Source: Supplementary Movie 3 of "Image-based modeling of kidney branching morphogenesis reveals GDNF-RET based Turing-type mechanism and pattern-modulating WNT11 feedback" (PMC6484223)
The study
The authors culture embryonic mouse kidneys, film the growing ureteric bud epithelium, extract its outline and the places where it moves outward, and compare these with computer models of how growth factor signalling might be placed along the epithelium.

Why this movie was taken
It is one of the mutant cultures used to challenge the models, alongside a wild-type culture and another mutant. The kidney is Fgf10+/−; Gdnf+/−; Spry1+/− (called FGS), with one copy lost of each of two growth factor genes and of Sprouty1, which reduces receptor tyrosine kinase signalling. Kidneys were dissected at E11.5 and cultured on a filter. Single greyscale fluorescence panel; the bright structure is the ureteric bud epithelium. The reporter is not stated for this movie; it is probably Hoxb7/myrVenus, as in the wild-type culture. The methods give one image per hour; no clock is printed. 44 frames. Scale bar 200 µm.

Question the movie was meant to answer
How does the shape of the ureteric bud epithelium change over time in this mutant, and where does it grow or branch?

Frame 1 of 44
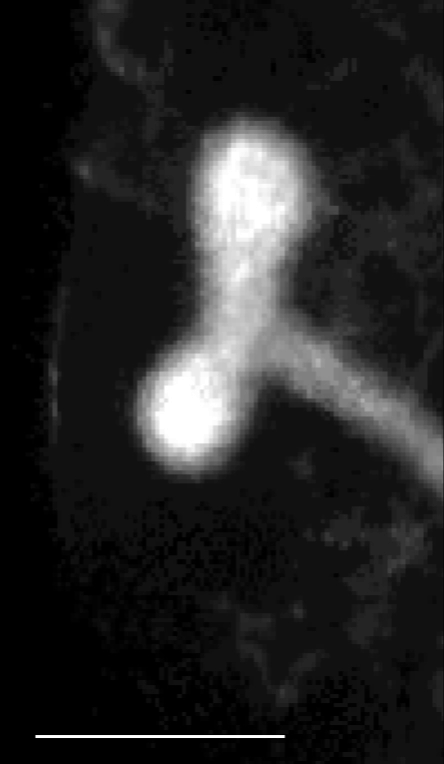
The ureteric bud has already branched once and is at the T stage: its trunk, the future ureter, leads to two arms, each ending in a swollen, still undivided ampulla. The ampullae are roughly 90 µm across, clearly wider than the trunk, and shine brightest, probably because more labelled epithelium is stacked in depth there. The surrounding metanephric mesenchyme is unlabelled and nearly dark, with a faint margin marking the edge of the explant.

In normal kidneys, mesenchyme around the tips secretes GDNF, which activates Ret on tip cells, while FGF10 acts through FGFR2. Both drive ERK signalling, proliferation and cell rearrangement, so tips swell, split and leave stalks behind. Sprouty1 restrains that signalling. Tips in turn sustain the mesenchyme that feeds them.

Here one copy each of Gdnf, Fgf10 and Spry1 is missing, so the ligand supply is probably lower but the brake weaker. The question is whether these offset one another, and where along the epithelium outgrowth then occurs. So far the basic layout looks intact, with no extra buds visible on trunk or arms. The upper ampulla is slightly broader and longer than the lower, but a single frame cannot show whether either is preparing to divide.

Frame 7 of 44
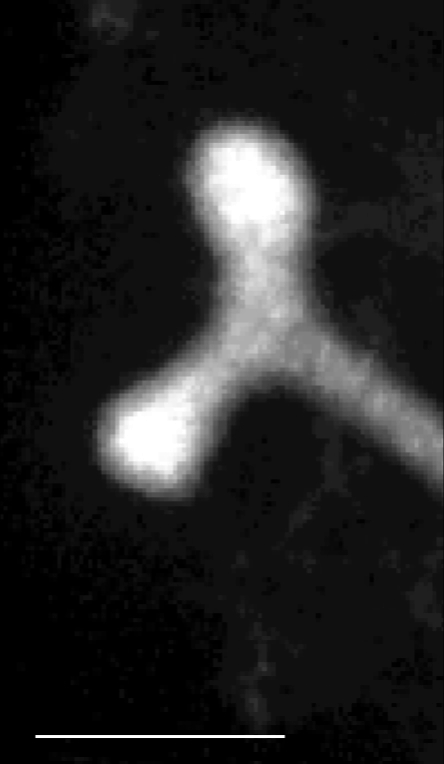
The two arms behave differently over these roughly six hours: the lower one elongates while the upper mainly reshapes in place. The lower ampulla moves some 40 µm away from the trunk junction, fairly steadily, and leaves a clear narrower stalk behind it, so the T opens into a Y. In other ureteric buds, tip cells proliferate and rearrange under Ret and FGFR2 signalling while some of their descendants fall behind into the stalk, which probably explains this pattern. Part of the apparent lengthening could instead be an obliquely oriented arm settling flat as the explant spreads on its filter.

By the last two frames the lower ampulla's rounded end has become blunter, with two slight corners. That widening may precede bifurcation, but no cleft separates daughter tips yet. The upper ampulla's far end hardly advances, while its neck becomes better defined. Neither the trunk nor the stalks form ectopic buds, so visible outgrowth remains at a tip despite reduced Sprouty1 dosage.

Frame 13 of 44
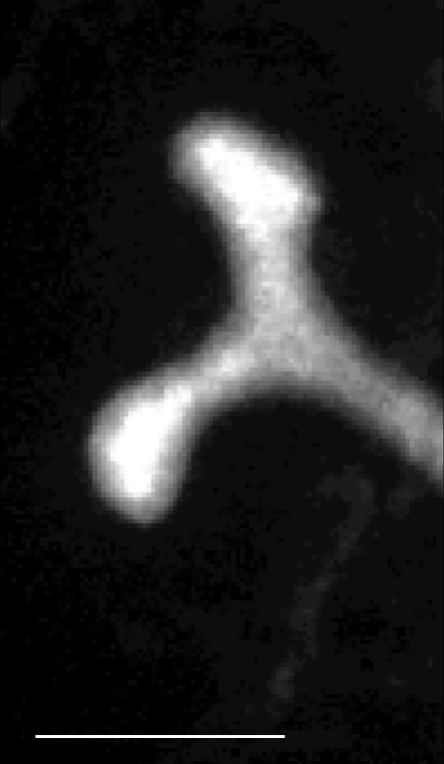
The upper arm is now closest to branching: over about six hours its rounded ampulla broadens obliquely across its stalk, from roughly 100 to 130 µm, into an anvil-like shape. A larger lobe reaches away from the trunk and a smaller shoulder forms on the trunk side, while the neck narrows. In ureteric buds generally, such flattening precedes bifurcation as outgrowth shifts from the middle of the tip to its corners. A cleft has not yet formed, so the split is only incipient, and it looks unequal.

The lower ampulla has not confirmed the bifurcation suggested earlier. Of its two corners, the one facing the space beneath the trunk advances about 30 µm while the other barely moves, so the ampulla bends relative to its lengthening stalk. This could be one-sided growth, or an early broadening that will later yield two tips.

Uneven ligand supply from the mesenchyme or tissue geometry could bias either arm; neither is visible here. Trunk and stalks remain free of ectopic buds.

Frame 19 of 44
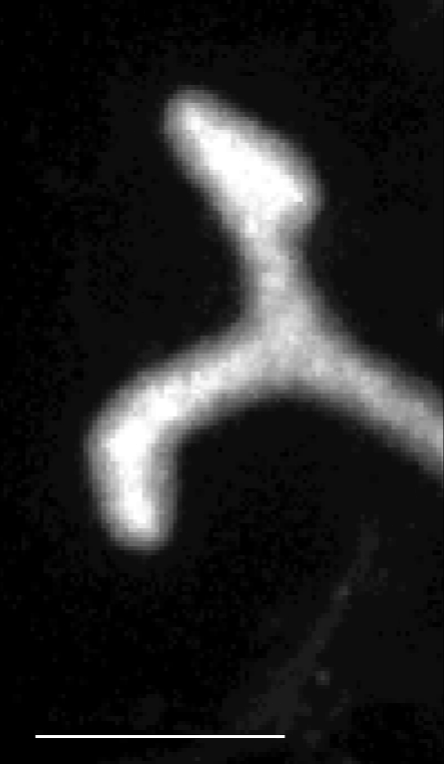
Both ampullae are now lengthening into narrower tubes from one end instead of splitting evenly. In the lower arm, growth is intermittent: the tip stands nearly still for about three hours, then its corner facing beneath the trunk advances about 20 µm over the next three while the outer corner stays put, so a broad ampulla becomes a sharply bent tube with a distinct elbow. This favours one-sided growth over the early bifurcation considered before, although the elbow could still bud. As the ampulla thins, its stalk becomes thicker and brighter, suggesting that cell rearrangement redistributes existing epithelium as well as any proliferation adding to it; flattening on the filter could contribute.

The upper ampulla does not share the pause; its distal lobe extends about 25 µm throughout. Its trunk-side shoulder hardly advances but becomes undercut as the neck narrows, so it now stands out as a possible second, lagging tip. The far face still has no cleft, leaving the split unequal and incomplete. Because only one arm paused, a local cause such as uneven ligand supply or mechanical constraint is more likely than a culture-wide slowdown. No ectopic bud appears on trunk or stalks.

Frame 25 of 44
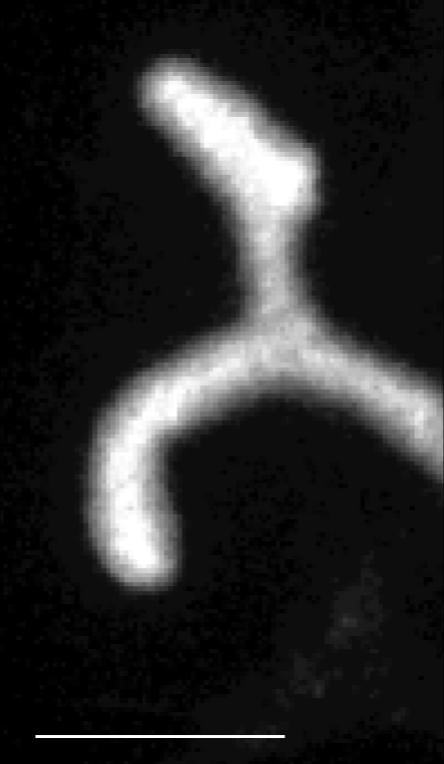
Both arms keep growing at their leading ends, but in the upper arm only the distal lobe advances, by about 30 µm. The trunk-side shoulder becomes a blunt, bright knob that stays where it is. A very shallow dip begins to set it off on the far face too, so it remains a possible second tip, but one without outgrowth of its own so far. The stalk below narrows to an even tube about 45 µm wide, probably as cells rearrange and tip descendants are left behind.

The lower tip also advances about 30 µm, fairly steadily. Its sharp elbow relaxes into a smooth curve and thins without budding, which weakens the earlier idea that the outer corner would become a second tip. That region is probably becoming stalk, leaving one end still active. The end is only slightly wider than the tube behind it, so it shows no sign of dividing yet.

The trunk begins to widen where it leaves the field, from about 45 to 55 µm, without forming a bud. Growth persists, but branching is slow and uneven: the study's wild-type culture, which started somewhat further along, carries about seven tips at the same time.

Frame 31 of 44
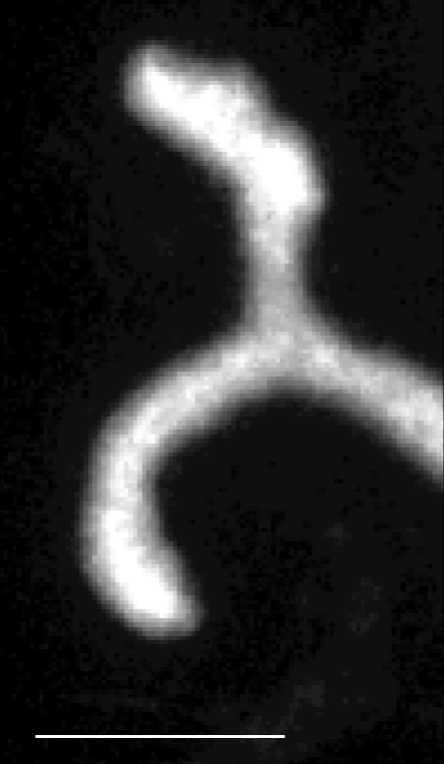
The upper arm shifts from lengthening to making new corners. Its distal end advances only about 15 µm, while over the last three or so hours the lobe's outer flank, facing away from the lower arm, swells into a second shoulder. The lobe becomes blunt and broad, and by the last hour or two its far edge is slightly concave between the distal end and the new shoulder, by about 5 µm. This is the first hint of a cleft, so the distal lobe appears to be starting to bifurcate while the trunk-side knob still lags. The indentation between this shoulder and the knob deepens slightly, mainly because the shoulder rises; the knob extends only about 5 µm toward the trunk.

The lower arm keeps elongating from one end, advancing about 40 µm and curving further beneath the trunk. Its former elbow thins and dims slightly while the distal part stays thick and bright, which strengthens the idea that the elbow is becoming stalk. The tip is slightly club-shaped but uncleft. Local differences in ligand supply, or constraint by surrounding tissue, could explain why one arm widens while the other extends. The trunk goes on widening at the edge of view, to about 65 µm, but neither it nor the stalks form ectopic buds.

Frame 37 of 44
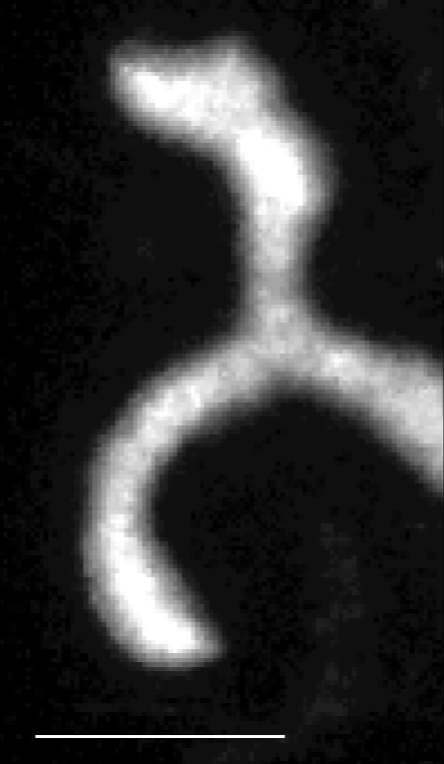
The upper arm's distal lobe is now bifurcating. Its outer shoulder advances about 20 µm, fairly steadily, and sharpens into a corner, while the original end moves only about 10 to 15 µm in the other direction. The epithelium between them lags, and the incipient cleft deepens to about 9 µm by the third hour. It then becomes shallower again as the original end swings away from the shoulder, so the two corners are diverging even though the cleft between them is not yet sharp. The lobe between the corners dims as it spreads, which suggests that epithelium is being redistributed or flattened as well as added. Ret and FGFR2 signalling is probably becoming concentrated at the corners, but this reporter cannot show that.

The trunk-side knob stays bright yet barely extends, and the notch separating it from the new shoulder does not deepen, so its status as a second tip remains uncertain.

The lower arm advances about another 30 µm, with its former elbow still thinning slightly and dimming. Its end becomes obliquely blunt, with a pointed corner facing the trunk, probably from continued one-sided growth; it has no cleft. The trunk widens further toward the edge of view, to about 80 µm, yet it and the stalks remain unbudded.

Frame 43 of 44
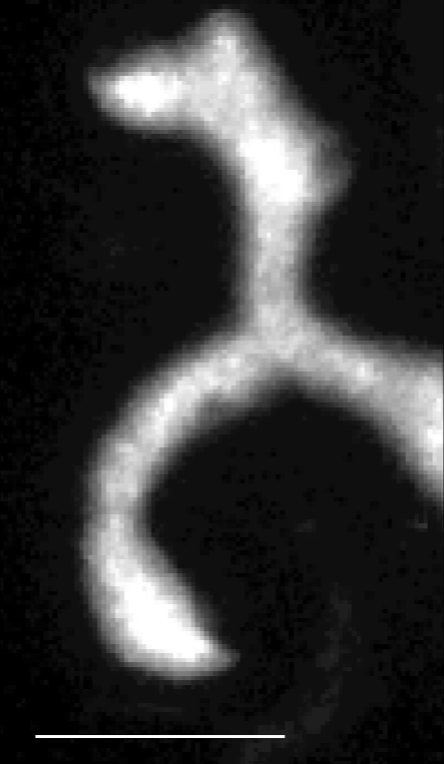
The upper arm's distal lobe has now resolved into two daughter tips. Both ends advance about 20 µm in diverging directions, and the shallow dip between them becomes an angular cleft about 11 µm deep. The original end narrows into a compact, bright tip while the epithelium joining the daughters stays dimmer, consistent with cells being drawn into the branches. The trunk-side knob also becomes active: from the first hours a faint, blunt protrusion emerges from its outer face, extending roughly 10 µm. It could be a lateral tip, although its dimness means it may be thin or angled out of the focal plane.

The lower arm slows to about 15 µm of advance. Its tube narrows from about 48 to 41 µm behind an end that swells from about 66 to 76 µm, so an ampulla is re-forming, with one pointed corner still leading and no cleft. A dim ledge also spreads gradually along the inner side of this arm's stalk near the trunk junction; it could be thin epithelium or tissue turning out of focus. Tip swelling and division therefore persist with this combined gene dosage, but unequally between arms. The mesenchymal ligand pattern behind that asymmetry remains unseen.

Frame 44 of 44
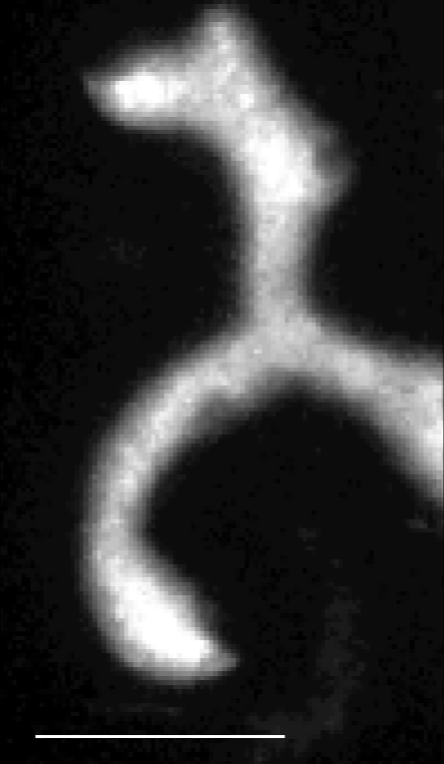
The epithelium keeps its branching pattern in this last hour, with any growth confined to a few micrometres, close to the measurement limit. In the upper arm, both daughter tips and the cleft between them persist, so the bifurcation is holding. The trunk-side protrusion also persists, with a slightly more angular edge, which supports a slow lateral tip but does not establish one.

The lower arm's pointed end moves only a few micrometres. The narrow neck behind it persists at about 42 µm, against about 76 µm across the bright end, which supports an ampulla re-forming there; it is still uncleft. The dim ledge along the inner side of its stalk is still present and slightly broader. Its low signal suggests thin or out-of-focus epithelium rather than an ectopic bud, but a flat outline cannot exclude a bud pointing out of the plane.

The culture therefore ends with one arm branched and the other mostly elongated. Lower ligand dosage with a weaker Sprouty1 brake still permits tip-based branching, but this movie alone cannot say what causes the asymmetry.

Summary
In the kidney generally, mesenchymal GDNF and FGF10 drive ureteric tips to swell, extend and divide while Sprouty1 restrains the response. Here one copy of each gene is missing. The bud starts as a T with two round, undivided ampullae (0 h).

The lower arm then grows mainly from one end. Its ampulla bends beneath the trunk by about 12 h, pauses for some hours, becomes a tube by 24 h and slows again after 36 h. The arm lengthens from roughly 120 to 355 µm. It ends hooked, with a swollen tip behind a narrower neck but no cleft. Its former elbow barely moves, consistent with tip-led growth that leaves stalk behind.

The upper ampulla broadens unequally by 12 h. Its distal lobe lengthens until about 24 h, gains a second corner with a shallow dip by about 30 h and forms two daughter tips by 42 h. A trunk-side knob hardly moves until about 36 h, then develops a faint protrusion. Cell rearrangement and proliferation probably both contribute, but neither is resolved.

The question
The epithelium changes from a T to an asymmetric Y with one hooked arm and one branched arm. Outgrowth is concentrated at arm ends and at corners of widened ampullae. The lower arm extends from the start to frame 43, with a pause around frames 12 to 16; frames 29 to 43 show the upper bifurcation, which persists in frame 44. A third, trunk-side tip remains uncertain. The study's wild-type culture, which starts slightly further along, forms many more tips in the same time, including early lateral ones, so branching here is sparse.

The movie answers the question clearly for overall shape and main outgrowth sites, but partly for branching, because a flat outline cannot resolve depth and the culture ends with small protrusions unfinished. One mutant kidney cannot show whether the asymmetry is typical or genetic, nor where signalling occurs. In other work, most Fgf10/Gdnf double heterozygotes have a missing or severely delayed bud at this stage, and Sprouty1 loss can restore kidney development when ligand is short [PMC2797609]. The intact T seen here fits partial compensation by the weaker brake, but does not test it.

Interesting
The lower arm turns inward on the side of the faint explant margin seen in the first frames, and its outer bend then stays fixed. Limited mesenchyme, an attractive ligand source or a mechanical boundary could steer it. I have low confidence, as the margin fades and cannot be followed. Labelling Six2-positive mesenchyme, or placing GDNF beads on the outer side, would test this.

The trunk-side knob stays bright but stalls for about a day before its protrusion appears. Competition with the distal lobe could delay it. The lag is clear; its identity as a tip is not. Confocal stacks with Ret or Wnt11 staining would help, as would ablating the distal lobe.

The trunk roughly doubles in width near the edge of view, from about 45 µm around 18 h to about 90 µm at 42 h. The wild-type trunk also widens substantially, so the widening need not be an effect of the mutation, although here it flares more toward the edge. Lumen dilation, flattening, growth of the trunk wall or outgrowth outside the field could explain it; the trunk is unbudded only in its visible part. A wider field with lumen and proliferation labels would distinguish these.

